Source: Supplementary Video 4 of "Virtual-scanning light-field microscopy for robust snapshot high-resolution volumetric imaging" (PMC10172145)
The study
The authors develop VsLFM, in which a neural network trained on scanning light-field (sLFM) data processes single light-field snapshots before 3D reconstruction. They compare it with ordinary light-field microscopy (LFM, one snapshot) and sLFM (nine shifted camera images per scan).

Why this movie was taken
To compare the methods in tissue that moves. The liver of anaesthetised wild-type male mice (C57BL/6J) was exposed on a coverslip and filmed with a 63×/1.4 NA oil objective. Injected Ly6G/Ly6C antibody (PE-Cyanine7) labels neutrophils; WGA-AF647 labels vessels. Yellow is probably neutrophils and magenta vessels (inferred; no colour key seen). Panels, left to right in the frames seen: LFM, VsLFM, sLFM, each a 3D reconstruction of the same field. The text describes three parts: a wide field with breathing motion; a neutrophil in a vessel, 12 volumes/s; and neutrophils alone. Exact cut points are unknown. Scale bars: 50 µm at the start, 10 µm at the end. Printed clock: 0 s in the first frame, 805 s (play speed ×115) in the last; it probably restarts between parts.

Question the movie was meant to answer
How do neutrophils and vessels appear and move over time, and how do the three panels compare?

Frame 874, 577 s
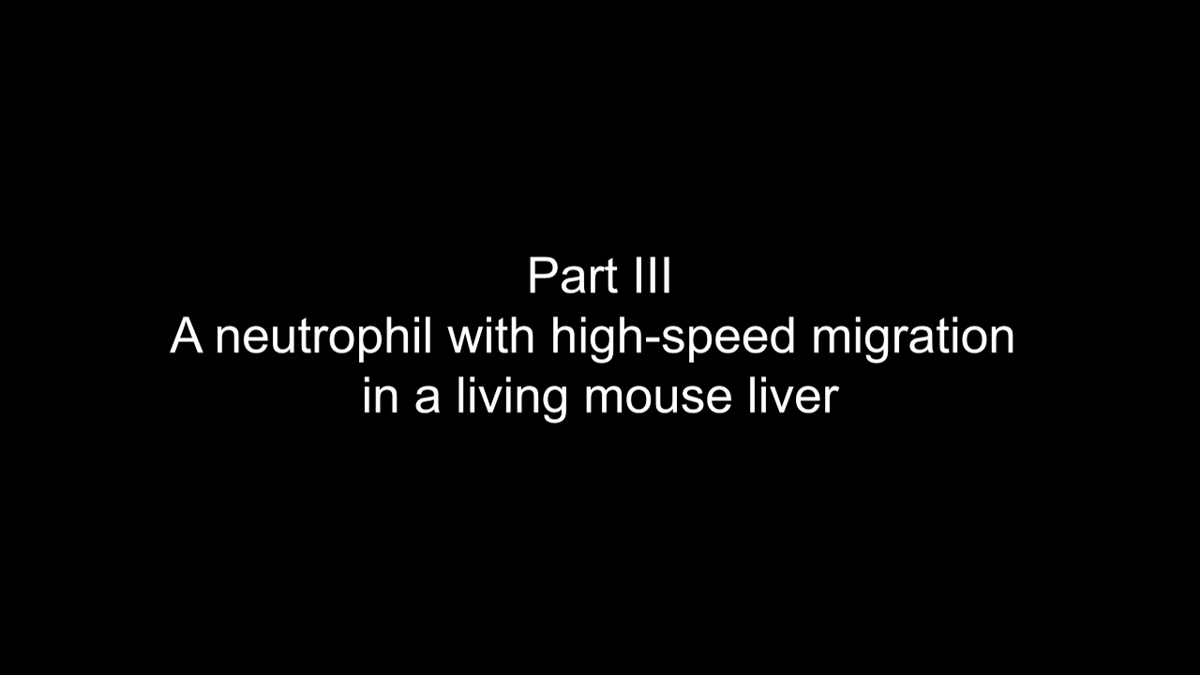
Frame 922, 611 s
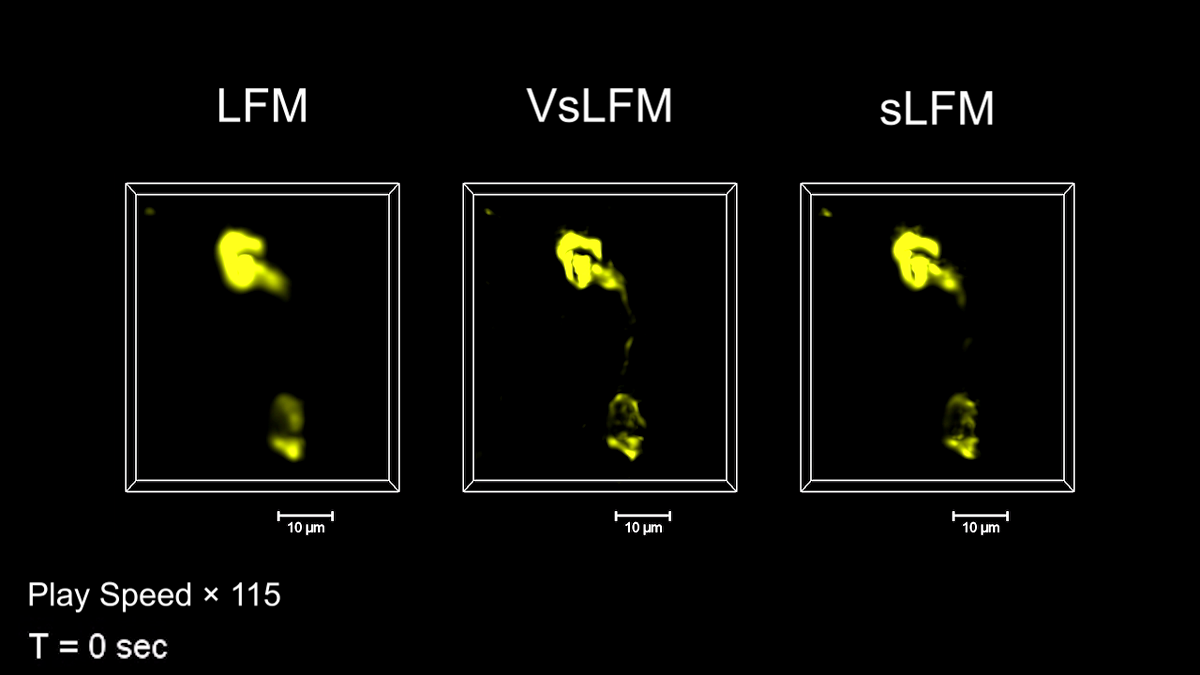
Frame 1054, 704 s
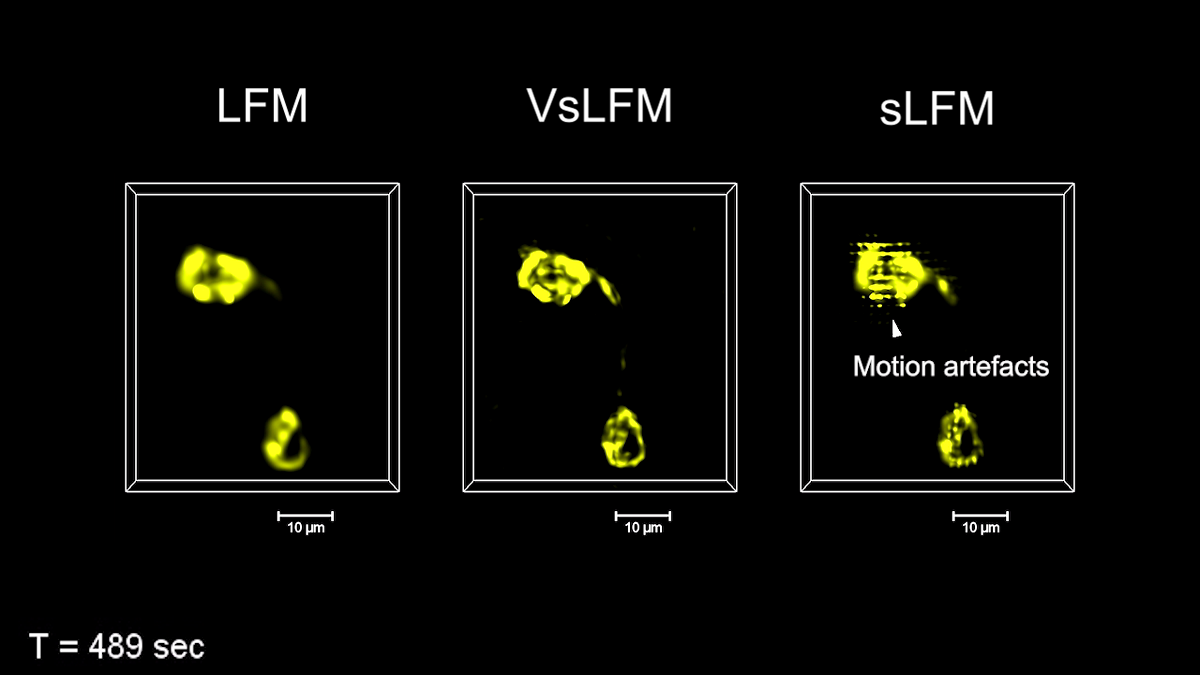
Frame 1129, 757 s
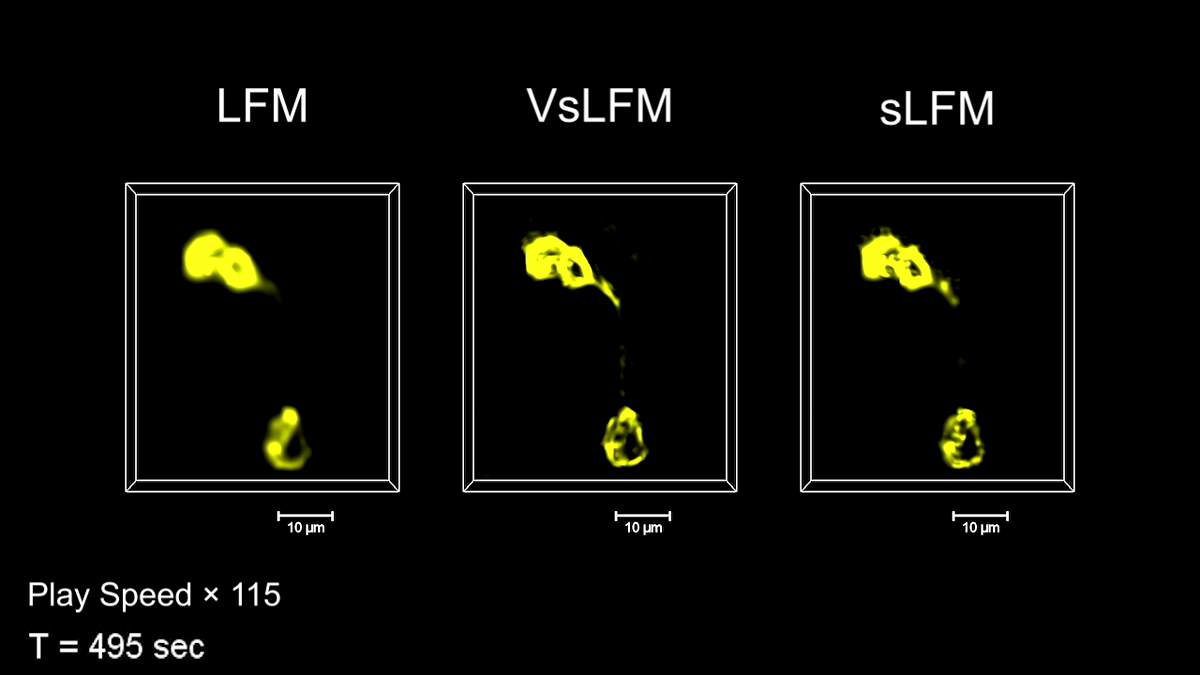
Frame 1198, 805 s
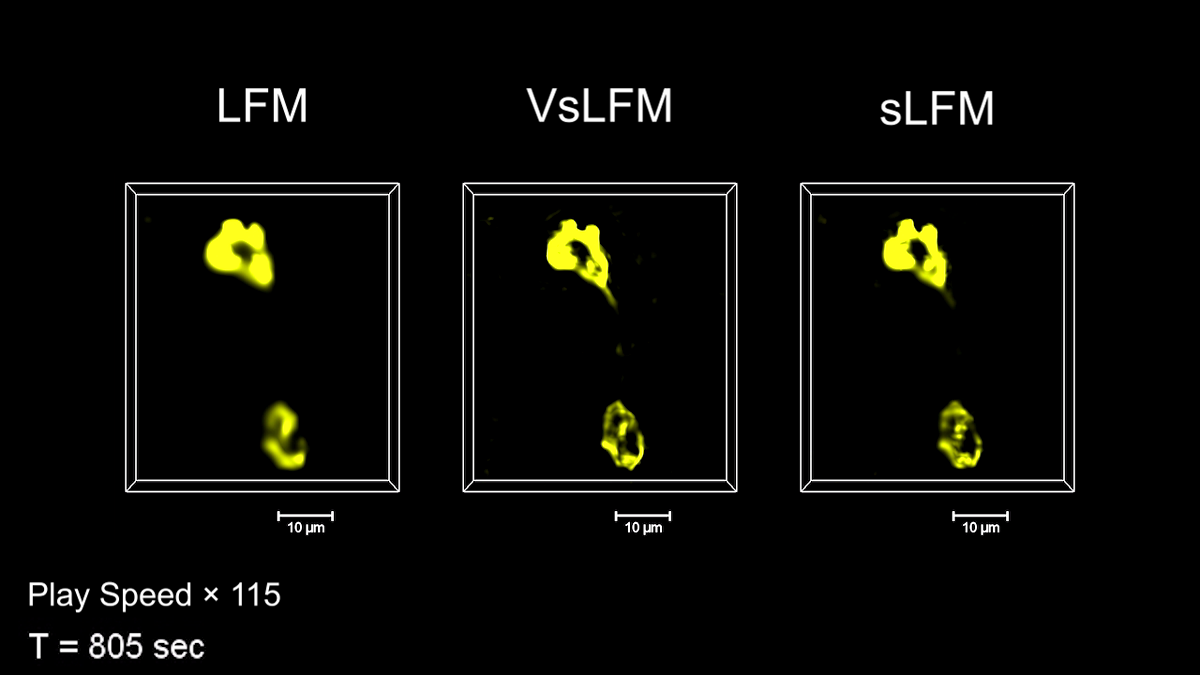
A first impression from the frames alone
Cell body draws away from a nearly fixed membrane stub, then returns to it and pivots about it. At about 231-356 s the body sits clear of a bright stub, most clearly in VsLFM and also in sLFM at 245 s. By 397 s they touch again. Between 489 and 495 s the body shifts about 2-3 µm while the stub hardly moves. The bright part later extends about 4 µm (by 578 s) and draws back about 7 µm (by 731 s) along one line. A cell that leaves and recovers a fixed piece of its own membrane suggests an elastic anchored tail, such as a retraction fibre or uropod tether, rather than debris shed behind a crawling cell. An anchor of this kind could hold a neutrophil against flow while it probes.

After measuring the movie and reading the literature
Neutrophil returns along its nearly fixed retraction fibre
In one mouse-liver movie, one neutrophil moves away from and then back to a thin retraction fibre that stays in nearly the same place; an apparent gap between them is probably, but not certainly, a stretch too faint for the display, and no elastic pull was shown.

What cannot be settled comes first. This is one cell in one movie, seen as a projection with faint signal removed and, in this part, no vessel channel. Whether the membrane stub was ever detached, what holds it, and whether it pulls were not tested by any experiment.

The stub is real. In VsLFM, body and stub are joined in 50 of 61 volumes. Between 231 and 356 s they look separated by 1.7-6.0 µm in 9 of 10 volumes. The tenth, at 287 s, shows a faint bridge; sLFM shows none in any of the ten. The gap falls when the body is farthest from the kink in the fibre, so a true break remains possible, at about 15%.

I still favour a continuous fibre, at about 75%. Empty background in the movie is exactly black, so weak signal has been cut off, and LFM loses the whole stub. Signal along the line towards the lower cell exceeds that in control strips in 59 of 61 volumes, although only a third of its length is lit in a typical one. Figure 5d labels the line a retraction fibre and shows it nearly continuous at 488.8 s, where the movie shows a stub and dots. The fibre in Supplementary Video 5 has a similar dark break that fills in again.

The fibre stays nearly in place: from 79 s on, its sideways position varies by about 0.4 µm while the body ranges over 5.2 by 7.9 µm. Sliding along its own length would not be seen. Between 489 and 495 s the body moves 2.5-2.7 µm in VsLFM and LFM while the lower cell moves less than 0.2 µm and the near part of the stub less than 0.1 µm. The body does swing, through 27 degrees, but its distance from the kink ranges from 11.2 to 17.9 µm, so this is not turning about a fixed radius.

Elastic pull is not supported. The return is slow, about 3 µm per minute, which suits crawling. The fast step carries the body slightly farther from the kink. The bright segment later shortens by about 7 µm while the body hardly moves, and brightness does not follow distance, though saturation makes that a weak test.

The structure is already named in the source paper, and retraction fibres behind liver neutrophils are known. Pivoting on tethers is known for rolling neutrophils. What is left is one neutrophil that comes back along its own fibre. The other labelled cell, in Video 5, does not return.

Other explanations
1. True break, then renewed contact (about 15%). For: zero signal in 9 of 10 volumes, at the greatest distance. Against: bridge at 287 s between gap volumes, clipped display, refilling break in Video 5.
2. Stub belongs to the lower cell or vessel wall (about 7%). For: the line reaches the lower cell; no vessel channel in Part III. Against: bright signal is continuous with the upper body at 79 s and 523-606 s.
3. Tissue shift or reconstruction error (about 3%). For: the lower cell shifts 0.8 µm in sLFM at 489 s. Against: lower cell still and body shift matched in LFM and VsLFM; stub centreline fixed.
Separate question, elastic recoil as the cause of return (about 10%; compatible with continuity). For: return along a fixed line; gap at the greatest distance. Against: slow return; the 489-495 s step increases distance from the kink by 1 µm; bright segment shortens 7 µm while the body moves about 0.9 µm; no distance-brightness relation, Spearman 0.01, p=0.93, 55 volumes of one cell (weak, saturated display).
Probabilities are judgements.

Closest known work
Nearest: PMC10172145 (opened; source), same object, named a retraction fibre; return and pivot not described in the passages read.
PMC11994454 (passages opened): mouse-liver neutrophils leave retraction fibres that break into bead strings (retractosomes). Same structure and organ; those cells migrate on.
PMC11473597 (passages opened): review; retraction fibres are membrane tethers at the cell rear; neutrophil migrasomes and retractosomes in mice.
PMC4928115 (passages opened): rolling neutrophils have load-bearing tethers and pivot about off-centre ones. Same mechanical idea; in vitro, under flow, faster.
PMC8230032 (passages opened): review of tether mechanics, tether retraction and left-behind fragments.
PMC10431918 (passages opened): anchored, elongated uropods in extravasating neutrophils.
PMC8257581 (passages opened): epithelial cells oscillate on tracks; different cell and cause.
Left as new: one neutrophil returning along its own nearly fixed fibre in vivo; no matching report found in six searches with a word-matching tool.

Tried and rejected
The sLFM and LFM gap values of a check used a wrong panel offset and are discarded; a check replaces them (offsets +337 and -338 px by correlation). Dark length along a least-cost path was noisy; only positions are used. The threshold-120 tip jumps to the body edge, so threshold 12 was used. Continuity throughout was lowered from 88% to 75% after counting 9 of 10 unbridged volumes. A fixed-radius pivot was tested and not supported. The held 489 s still was counted once. Videos 1, 2, 3 and 6 show other samples and were not opened. The antibody recognises Ly6C as well as Ly6G, so cell identity rests on the authors' label.

